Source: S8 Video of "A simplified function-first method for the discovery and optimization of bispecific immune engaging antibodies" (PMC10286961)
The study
The authors build a plasmid with exchangeable binding arms to make bispecific T-cell engagers (BiTEs), antibody-derived molecules meant to link T cells (via CD3) to target cells, and test unpurified BiTE supernatants from HEK293T cells on Jurkat and primary human T cells.

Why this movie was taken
It is one of a set of co-cultures comparing BiTEs with different target and CD3 arms. Here 10 000 primary human T cells (unlabelled) and 2000 Raji target cells (CD19+, EGFRvIII-; stable nuclear red fluorescent protein) were given raw supernatant for F269-1E2, a BiTE with an EGFRvIII-specific arm (F269) and a new CD3 arm (1E2). Single panel: Incucyte phase contrast (grey) overlaid with red fluorescence (target cells). Images were taken hourly; the printed clock runs from 0 to 2 d 18 h (66 h). Scale bar 400 µm; printed field 0.94 x 0.64 mm.

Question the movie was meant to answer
How do the red target cells and the unlabelled T cells behave over time with this BiTE, and does the number of target cells change?

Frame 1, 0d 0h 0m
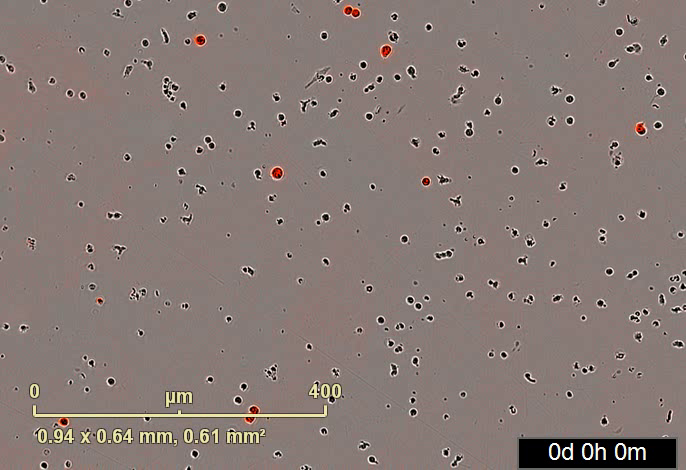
This co-culture tests whether a T-cell engager acts only when its target antigen is present. A BiTE has one arm for CD3, part of the T-cell receptor complex, and one for a surface antigen on the target. When both are bound, the receptors cluster at the contact. In other systems this triggers release of perforin and granzymes, cytokine secretion, T-cell enlargement, clustering and division. Here the 1E2 arm can hold CD3, but Raji, a B-lymphoma line, lacks the EGFRvIII that F269 recognises, so no bridge should form. If the CD3 arm alone does not activate T cells, Raji should survive and divide; loss of Raji or T-cell blasting would point to antigen-independent activation, an alloresponse or something else in the raw supernatant.

At the start, the T cells look mostly unengaged: small, scattered, round or irregular cells, singly or in little groups, with some debris and a few elongated cells. About ten Raji cells carry the nuclear red protein, most of them larger than the T cells, and two close pairs may be recent divisions or chance neighbours. One tiny red spot is probably a fragment or dying cell. A few Raji touch unlabelled cells, but none is surrounded by T cells, and contact alone does not show a synapse.

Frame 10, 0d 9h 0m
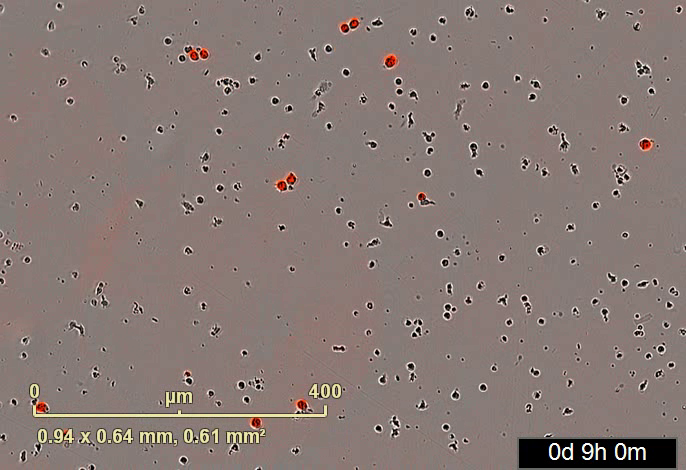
The Raji cells are still cycling, and the T cells show no sign of attacking them. Two Raji cells that were single at the start divide, one within the first 2 hours and the other by 3 hours. Each pair of daughters keeps bright nuclear protein and stays side by side to 9 hours. This makes it more likely that the persistent pair near the top was also a recent division; the bottom pair has parted or lost a member by 7 hours. The Raji count rises from about ten to twelve, in line with a lymphoma line that doubles in roughly a day or more.

The T cells crawl and change shape but remain small and dispersed, with no enlarged blasts. One little group of about six unlabelled cells, present from the start below the upper-left Raji cell, stays together without clearly growing. An unlabelled cell touches the central daughters at 3–4 hours and has left by 6, so this looks like brief scanning rather than a lasting synapse. One small Raji cell is touched by an irregular unlabelled cell from 8 hours; its nucleus is compact and dimmer than its neighbours', but its signal has not fallen since the start, so there is no sign yet that it is failing. So far this fits a BiTE that lacks its target antigen, though activation can take longer to show.

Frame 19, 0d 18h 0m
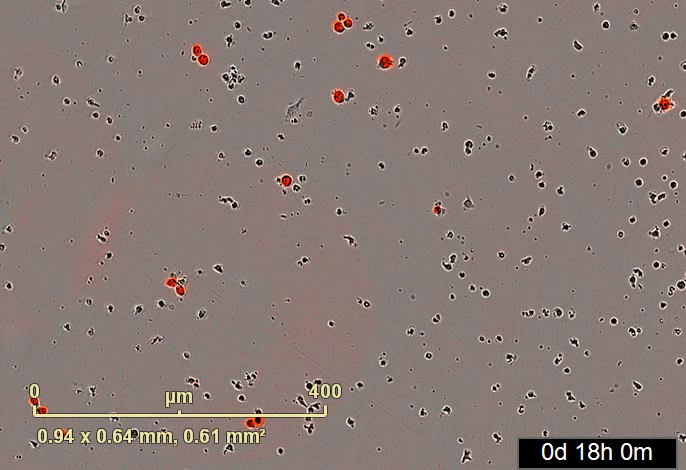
Raji cells keep proliferating, and T-cell contact has not visibly stopped them. The count rises from about twelve to about sixteen, close to a one-day doubling time, although cells crossing the field edge make it approximate. Single Raji cells become pairs at the lower left (by 12 hours), at the bottom (by 13 hours) and left of centre (between 13 and 14 hours). The upper pair becomes a trio by 17–18 hours, probably because one member divided.

The left-of-centre pair is the most informative: unlabelled cells touch it from 14 to 18 hours, yet both daughters keep bright nuclear protein. That argues against rapid killing through contact. The central daughters simply drift apart after 12 hours. At the right edge, several unlabelled cells now touch a still-bright Raji cell, which could be scanning or an early attack. The small Raji cell has had irregular unlabelled cells against it in every hourly image from about 15 hours. These make its outline ragged, but its nuclear signal is unchanged, so this is a lasting contact rather than a visible death.

T cells remain mostly small and scattered, without expanding clusters, so there is still no clear sign of antigen-independent activation.

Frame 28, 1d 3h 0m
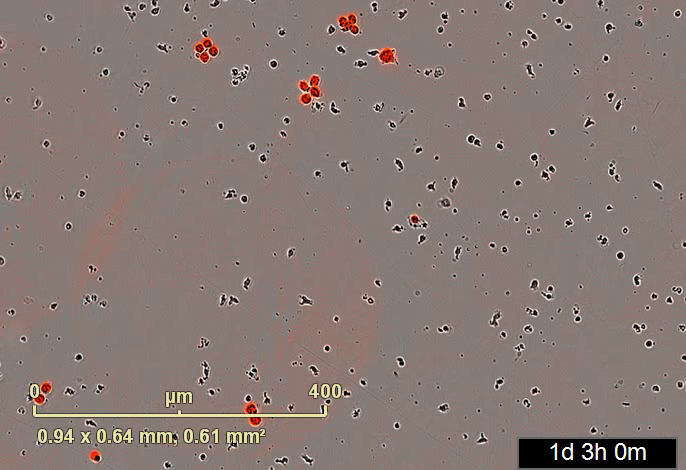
Raji cells keep dividing and also gather into groups. The upper trio becomes four by 20 hours, and the upper-left pair becomes four by about 22 hours, 17–19 hours after that family's first division. The central daughter still in place divides between 19 and 20 hours, about 18 hours after its own birth. All keep bright nuclear protein to 27 hours, so the cells are cycling rather than dying.

Elsewhere, loosely attached Raji cells shift between hourly images. The left-of-centre pair, with unlabelled cells attached, moves toward the central pair at 19–20 hours, and by 21 hours a tight group of four lies there. The two pairs have therefore probably joined, and the contacted daughters survived. A clump of about six enters from the right edge at 20–21 hours, is near the centre with several unlabelled cells on it at 22, lies about 220 µm farther on at 23, whole and bright with its unlabelled fringe, and is gone by 24. It almost certainly drifted out rather than being killed. The visible count rises from about sixteen to about twenty-four, then falls to about nineteen, which makes the local total a poor measure of survival.

The small Raji cell persists with unchanged signal beside the same kind of grainy unlabelled companions. T cells elsewhere remain small and dispersed, without blasts or growing clusters.

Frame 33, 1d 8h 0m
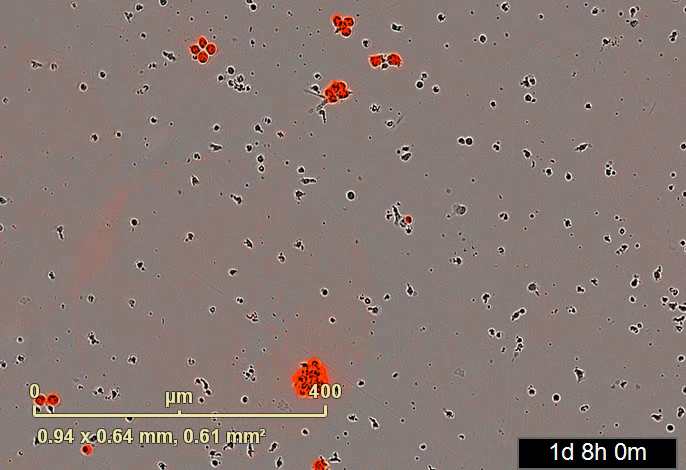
Raji cells are now aggregating as well as dividing, and the aggregates stay bright. A clump of well over ten cells drifts in from the bottom edge at 28 hours and reaches the pair there by 30. When it moves on, the pair is gone from its old place, so it probably joined the clump, though displacement is possible. Because B-lymphoma cells often stick together, the clump may reflect both adhesion and clonal growth. Its intact travel supports the earlier view that the vanished clump drifted away.

The compact Raji body in the upper group resolves into two by 30–31 hours, either a division or overlapping cells separating, and an unlabelled cell sits between them by 32. The upper group of four tightens and probably gains a cell or two. Slender unlabelled cells, probably polarised T cells, now press against it, closer engagement than before. Its nuclear protein stays bright, so no killing is visible. Away from Raji, T cells remain small and dispersed, without obvious blasts.

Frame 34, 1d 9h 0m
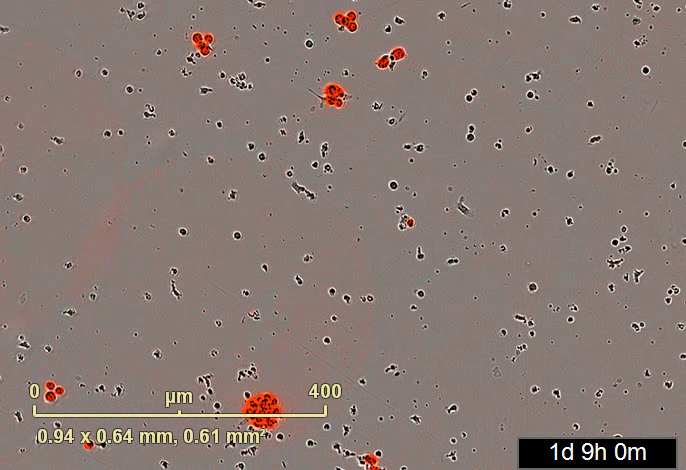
Raji growth continues, and contact with T cells still does not visibly stop it. The lower-left pair becomes a trio within the hour, most likely because one member divided, though a drifting cell could have joined. The large aggregate travels about 80 µm as one body and looks rounder, with bright nuclear protein throughout. Its cells therefore adhere firmly to each other but only loosely to the plate. The movement is probably passive drift, and the few unlabelled cells at its rim may be chance neighbours.

The compact upper group is the better test of T-cell attack: slender unlabelled cells remain against it for another hour, yet it keeps its bright nuclear protein. The neighbouring two Raji cells also stay bright with an unlabelled cell between them, and the small Raji cell persists beside its unlabelled companions. Most T cells remain small and dispersed. The short chains of unlabelled cells look like passing contacts, not the growing clusters expected of strong activation.

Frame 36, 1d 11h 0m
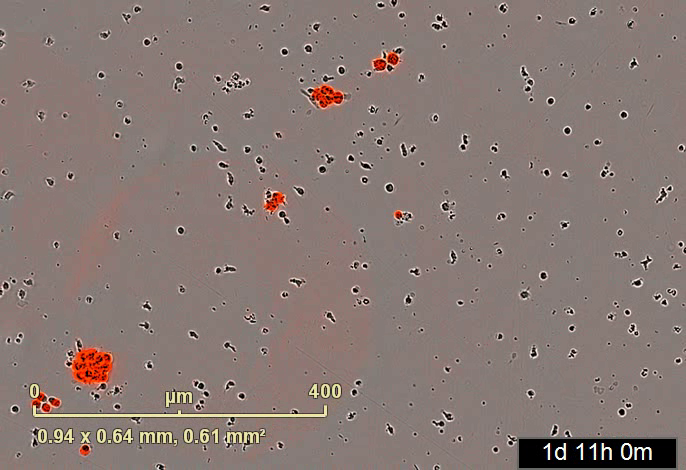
Raji clumps are now being redistributed more than visibly lost, and the local count remains a poor measure of survival. The large aggregate stays near the bottom edge until 34 hours, then shifts about 240 µm toward the lower-left group in an hour without breaking up, probably by passive drift. The two upper groups of about four, bright at 34 hours, are gone by 35. These long-settled groups were therefore not firmly attached; displacement is likelier than such rapid killing, as no bright fragments remain, but their fate is unseen.

The lower-left trio becomes at least four by 35 hours, probably by division. The upper group with slender unlabelled cells spreads wider and stays bright, so two more hours of contact have not visibly killed it. A small clump that appears near the centre at 34 hours carries unlabelled cells and looks ragged at 35, which could mean early damage or just overlap with them. T cells elsewhere remain small and dispersed, without growing clusters.

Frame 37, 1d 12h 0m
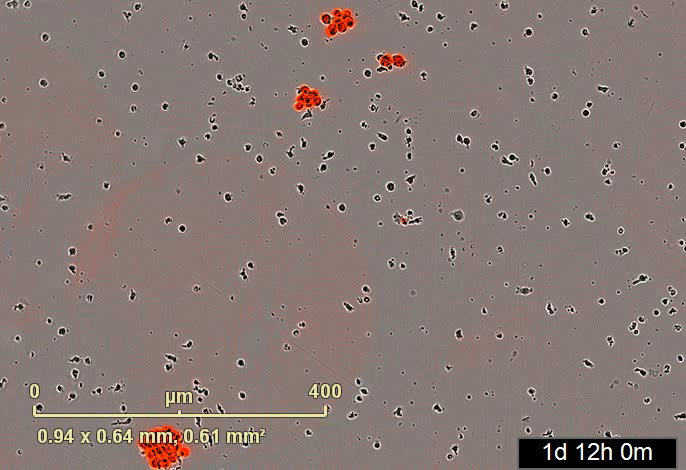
The small Raji cell is now dying, and the change is abrupt. Its compact nuclear signal held steady for the first 35 hours, through about 20 hours of unbroken contact with grainy or irregular unlabelled cells, and has fallen by more than half within this hour to a small fleck among them, as expected if the nucleus breaks up and the protein leaks out. Overlying cells could mask part of it. Long contact before the collapse makes slow killing by a T cell or engulfment by a phagocyte possible, but one cell cannot separate these from spontaneous death with neighbours gathered around.

The larger Raji clumps stay bright. The upper group becomes more compact and most of its slender companions have left its sides, so their contact looks reversible rather than lethal. The neighbouring two Raji cells also persist. The large aggregate moves about 150 µm to the bottom edge, while the lower-left group and the single cell below it vanish, either swept away or joined to it. The ragged clump is gone too; a bright clump of about eight near the top may be it relocated or a newcomer. T cells remain small and scattered.

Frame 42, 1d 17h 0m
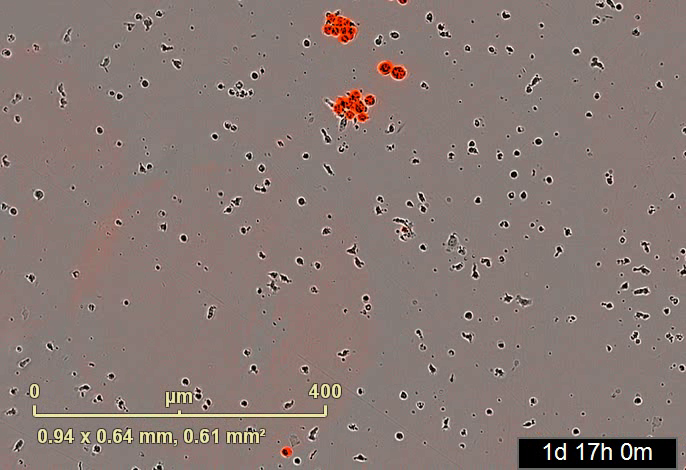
Raji cells survive and probably still divide in the clumps that remain, while loose aggregates are carried out of view. The large aggregate travels about 350 µm along the bottom edge in each of two hours, reaches the right edge intact and bright at 38 hours, and is gone by 39. The fall in local count is therefore mostly export, which supports the passive-drift reading. A smaller clump with unlabelled cells at its sides passes along the bottom from 38 to 40 hours and then disappears, fate unseen.

The upper group spreads and seems to gain a few bright cells by 41 hours, probably by division, though overlap hampers counting. Slender, probably polarised T cells press on it again at 40–41 hours. The neighbouring two Raji cells lose their unlabelled companion by 41 hours and remain round and bright, another reversible, non-lethal contact.

The failing Raji cell persists only as a fleck among ragged unlabelled material, consistent with death. Other T cells stay small and dispersed; one little cluster has not grown.

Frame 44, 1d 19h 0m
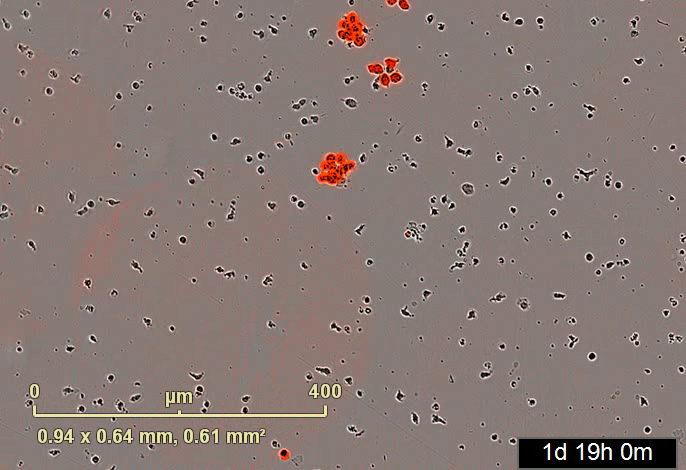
Raji cells are still completing mitosis 43 hours into co-culture, which is the clearest evidence yet that T cells are not suppressing them. The neighbouring two Raji cells are large and round at 42 hours, with nuclear protein spread more widely than before, as expected when the nuclear envelope opens in mitosis, and become four smaller, bright cells by 43 hours. Near-synchronous division suggests they were sisters. It comes only 12–13 hours after they resolved as two, shorter than the 17–19 hours between divisions in two Raji families earlier, so that separation may have been overlapping cells parting rather than a division. The four daughters are angular and meet around unlabelled cells, so T-cell contact has resumed, but its outcome is open.

The upper group moves about 90 µm intact and keeps its nuclear protein as most slender companions leave its sides, again a reversible, non-lethal contact. The dying Raji cell remains a fleck in ragged material. A few larger, grainy unlabelled cells could be blasts or other leukocytes, but most T cells remain small and dispersed, without expanding clusters.

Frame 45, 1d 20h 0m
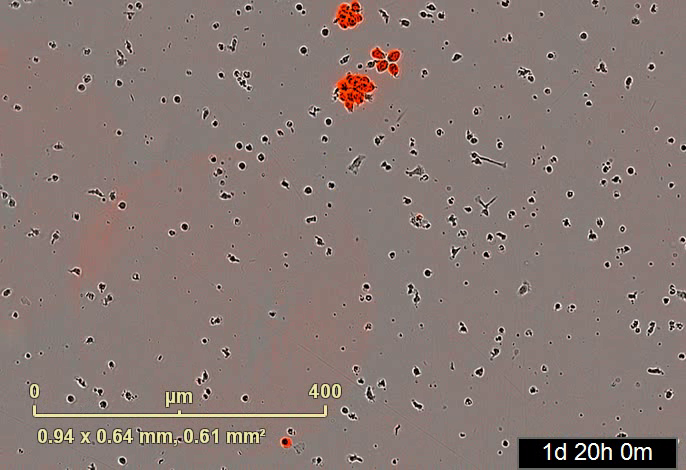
The four Raji daughters survive their first hour after division, and renewed T-cell contact has not visibly harmed them. They now sit in an open rosette as separate, bright, tapered cells. The unlabelled cell at their centre is no longer obvious, although one still touches the rosette's side, so at least part of this contact was reversible too.

The larger clump below them travels about 90 µm in the hour and now lies almost against them, still bright and whole, probably through passive drift. Small irregular unlabelled cells cling to both its flanks, which could be T cells scanning it or neighbours carried along. The top clump rounds up and stays bright, as does the lone Raji cell near the bottom. The pair at the top edge is out of view after a small shift of the whole field, so this is no loss.

A few unlabelled cells are now strongly elongated or branched, perhaps migrating T cells or other leukocytes. Most T cells remain small and dispersed, without activation clusters.

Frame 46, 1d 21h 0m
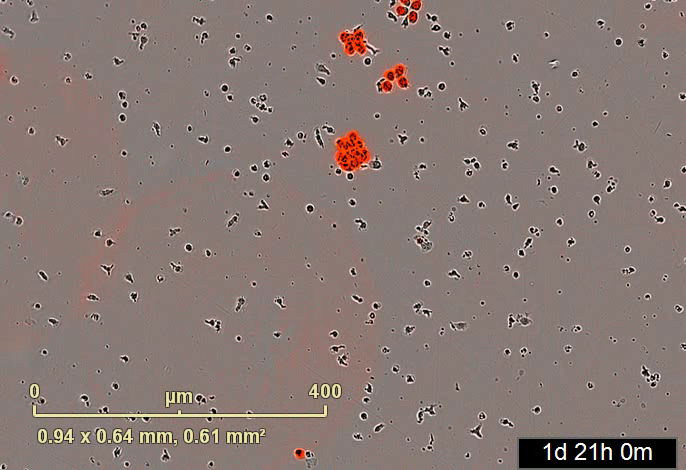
The Raji cells stay alive through another hour of changing T-cell contact. The four daughters have rounded from tapered shapes and remain bright two hours after division, while an irregular unlabelled cell now hugs the outer side of one. That contact could be scanning or an early synapse, but has caused no visible damage.

The larger clump moves about 60 µm away from them relative to its neighbours, probably by passive drift. It stays whole and becomes smoother as most of the irregular cells at its flanks leave, so they were not held firmly. A few small round cells and one larger, grainy cell touch it now. The top clump loosens but stays bright, with a slender cell against it.

About four bright Raji cells appear at the top edge as the field shifts. They may include the earlier pair, but division cannot be inferred. The lone Raji cell keeps an unlabelled neighbour, and the failing cell's fleck is barely visible. Elsewhere, T cells crawl and change shape without expanding clusters, still consistent with no target-dependent activation.

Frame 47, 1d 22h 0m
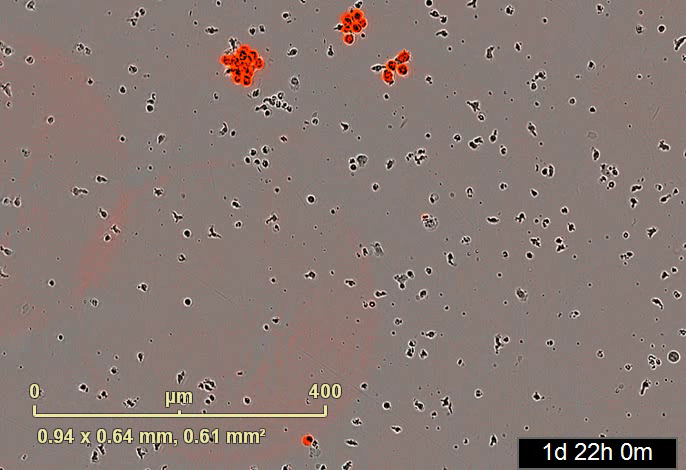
The largest Raji clump is loose enough to travel about 180 µm relative to its neighbours in one hour, again probably by passive drift, yet its cells stay together with bright nuclear protein. It spreads from a smooth mass into an irregular one, with a few unlabelled cells at its edges. The grainy cell and small round cells that touched it an hour ago are probably the similar trio now left behind, which would mean they never held it firmly.

The four daughters stay bright three hours after division while a slender, probably polarised T cell touches one side, and the lone Raji cell also survives beside its unlabelled neighbour. Just below the moved clump, the little group of unlabelled cells that has stayed together since the first hours is briefly larger, about ten cells instead of five to eight. A few cells may have joined by crawling or been swept in with the clump; without blasts, this is weak evidence of activation. The top-edge Raji group leaves view as the field shifts, so this is not a loss. The dying cell's fleck persists beside grainy material.

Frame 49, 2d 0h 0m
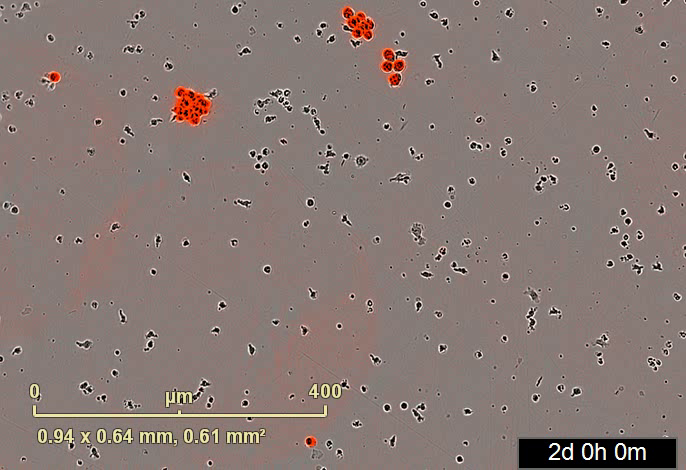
The Raji cells still survive T-cell contact at 48 hours. The four daughters shift from an open rosette to a short row and then a tight cluster, all rounded and bright five hours after division, although an unlabelled cell again touches one of them. The lone Raji cell also stays bright, with its former neighbour no longer clearly attached.

Drift continues to change the local count. A large bright aggregate appears at the left edge at 47 hours and is gone an hour later. The existing large clump, whole and bright, probably moves about 90 µm, although exchange with the newcomer cannot be excluded between hourly images. A single Raji cell with unlabelled companions then appears on the left, perhaps shed by a passing clump.

The dying cell's nuclear fleck is no longer visible, consistent with completed death or masking by grainy material. The small, long-standing unlabelled group near the moved clump is back to about six cells at 47 hours; at 48 a loose patch and a string of crawling cells lie beside it, without obvious blasts. Its make-up changes from hour to hour but it does not keep growing, which argues against an activation cluster.

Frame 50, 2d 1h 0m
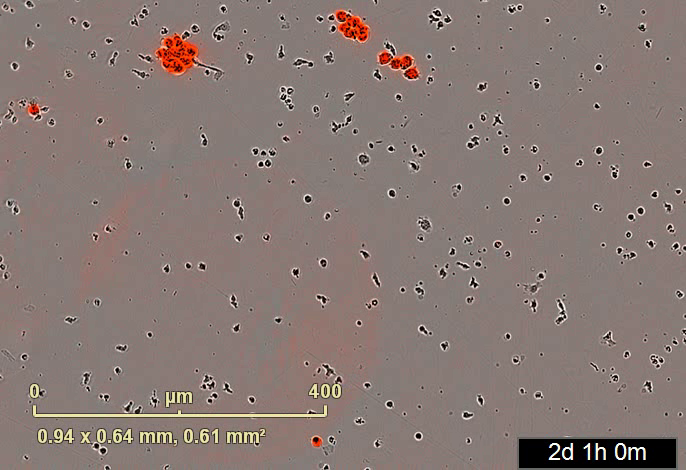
The Raji cells keep their nuclear protein through another hour of contact, though one now draws more company. The single Raji cell on the left, about 50 µm from its last place, had two or so unlabelled neighbours and now has several pressed around it. Its outline is less smooth, so this could be T-cell scanning, an early attack or cells overlapping it; its nucleus is still bright.

The large clump drifts about 70 µm, whole and bright. A thin unlabelled strand about 40 µm long extends from its side and ends at a pale cell. A pale unlabelled cell was already attached near that side an hour ago, so this is probably a leukocyte gripping both clump and plate and being stretched as the clump moves, or a migrating cell's long tail; neither implies killing. The four daughters open from a tight cluster into a row, still bright with an unlabelled cell touching them.

The patch and string of crawling cells have scattered, leaving the same small unlabelled group of about five or six seen since the first hours, which further weakens the case for an activation cluster.

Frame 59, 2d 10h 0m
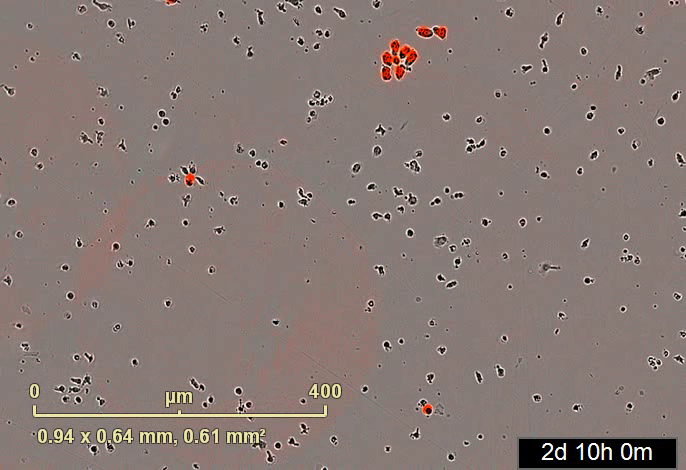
Raji cells survive another nine hours and are still dividing, and the fall in local count again looks like export rather than killing. The top clump leaves view after 52 hours. The large clump is bright and, if anything, bigger at 55 hours near the top edge, then is gone an hour later with no bright fragments, so drift is the likelier cause.

The four daughters can be followed with fair confidence to 55 hours, about 12 hours after division, still bright despite repeated contacts. Another clump, perhaps the top one returning, then lies beside them for one image. At 56 hours about three Raji cells there are large and round with spread nuclear protein, each about twice the usual nuclear area, like the earlier pair just before it divided; by 57 hours a rosette of about six smaller cells replaces them, and by 58 about seven. Mitosis is the best explanation, although a cell left by the passing clump could add to the count. A separate pair stays nearby.

Two single Raji cells are now on the left, each with unlabelled companions. One becomes two at 56–57 hours, probably by division despite its companions, before drifting to the top edge. The other, possibly the crowded one seen earlier, drifts inward and by 58 hours is surrounded by several cells, probably T cells, like petals, the closest engagement yet on a lone cell. Its nuclear protein stays bright, so killing is not shown. The lower lone cell persists without dividing. Other T cells remain small, without expanding activation clusters.

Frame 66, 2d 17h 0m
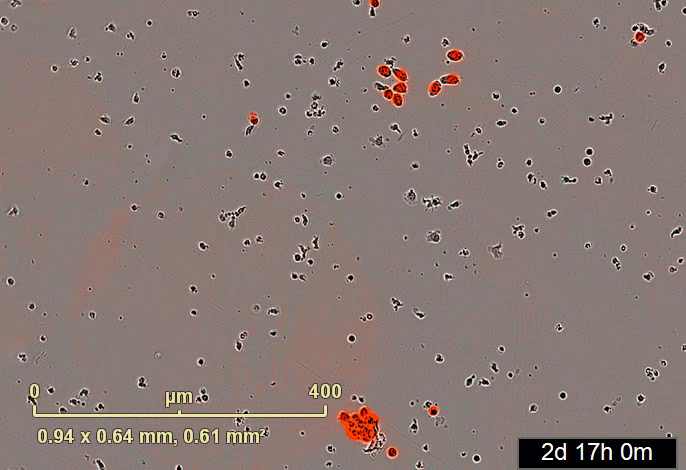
Most Raji cells still survive at 65 hours, and even T cells that seem to hold on to clumps are not visibly killing them. A bright aggregate of well over ten cells arrives from the bottom edge by 61 hours, moves inward until 64, then back by 65, a reversal that fits passive drift. A fringe of slender cells, probably T cells, is on it in every image from 61 to 65 hours, firmer adhesion than most earlier contacts, yet the Raji nuclear protein stays bright. A group of about five Raji cells with unlabelled neighbours also shows at the right edge at 61 hours only.

The upper group sheds a pair by 60 hours and leaves a cluster of about five, so these cells adhere loosely. The older pair separates by 61 hours and one of its cells is out of view by 62, fate unseen. The single Raji cell is different: most petal-like T cells leave by 60 hours, but at least one unlabelled cell stays against it in every image. Its nuclear signal is steady to 64 hours, then falls by about a third by 65, which could be early damage or partial masking. Another Raji cell near the top right is now crowded by unlabelled cells. A few larger, grainy unlabelled cells could be blasts or other leukocytes, but no growing clusters form.

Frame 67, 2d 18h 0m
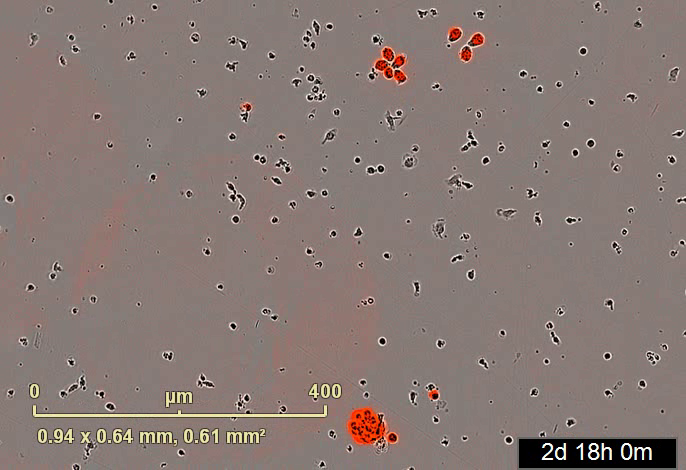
The Raji population ends the 66-hour co-culture largely alive and locally expanded, with roughly twenty-five or more bright cells against about ten at the start. Division and drift both shaped that number. The bottom aggregate tightens from a lobed mass into a smooth ball with bright nuclear protein, while slender cells, probably T cells, stay at one side for a sixth hourly image without visible killing. The upper five draw into a rosette and three neighbours gather loosely, all bright. The lower lone cell is still bright but has not divided in 29 hours, so not every Raji cell is cycling.

Two Raji cells are less certain. The single one with an unlabelled cell attached is small and patchy, and its nuclear signal has dropped again, to under half of its level two hours ago. A continuing fall favours real damage over brief masking, after many hours of contact. The crowded one near the top right is gone along with most of its crowd, so it was displaced or killed.

A few grainy cells spread or extend tails, perhaps migrating leukocytes. Most T cells remain small and scattered. Overall, this fits F269-1E2 failing to engage EGFRvIII-negative targets. In the companion movie with the same BiTE and EGFRvIII-positive U87 cells, target fluorescence falls by about 80% and T cells form large clusters, which is the response missing here.

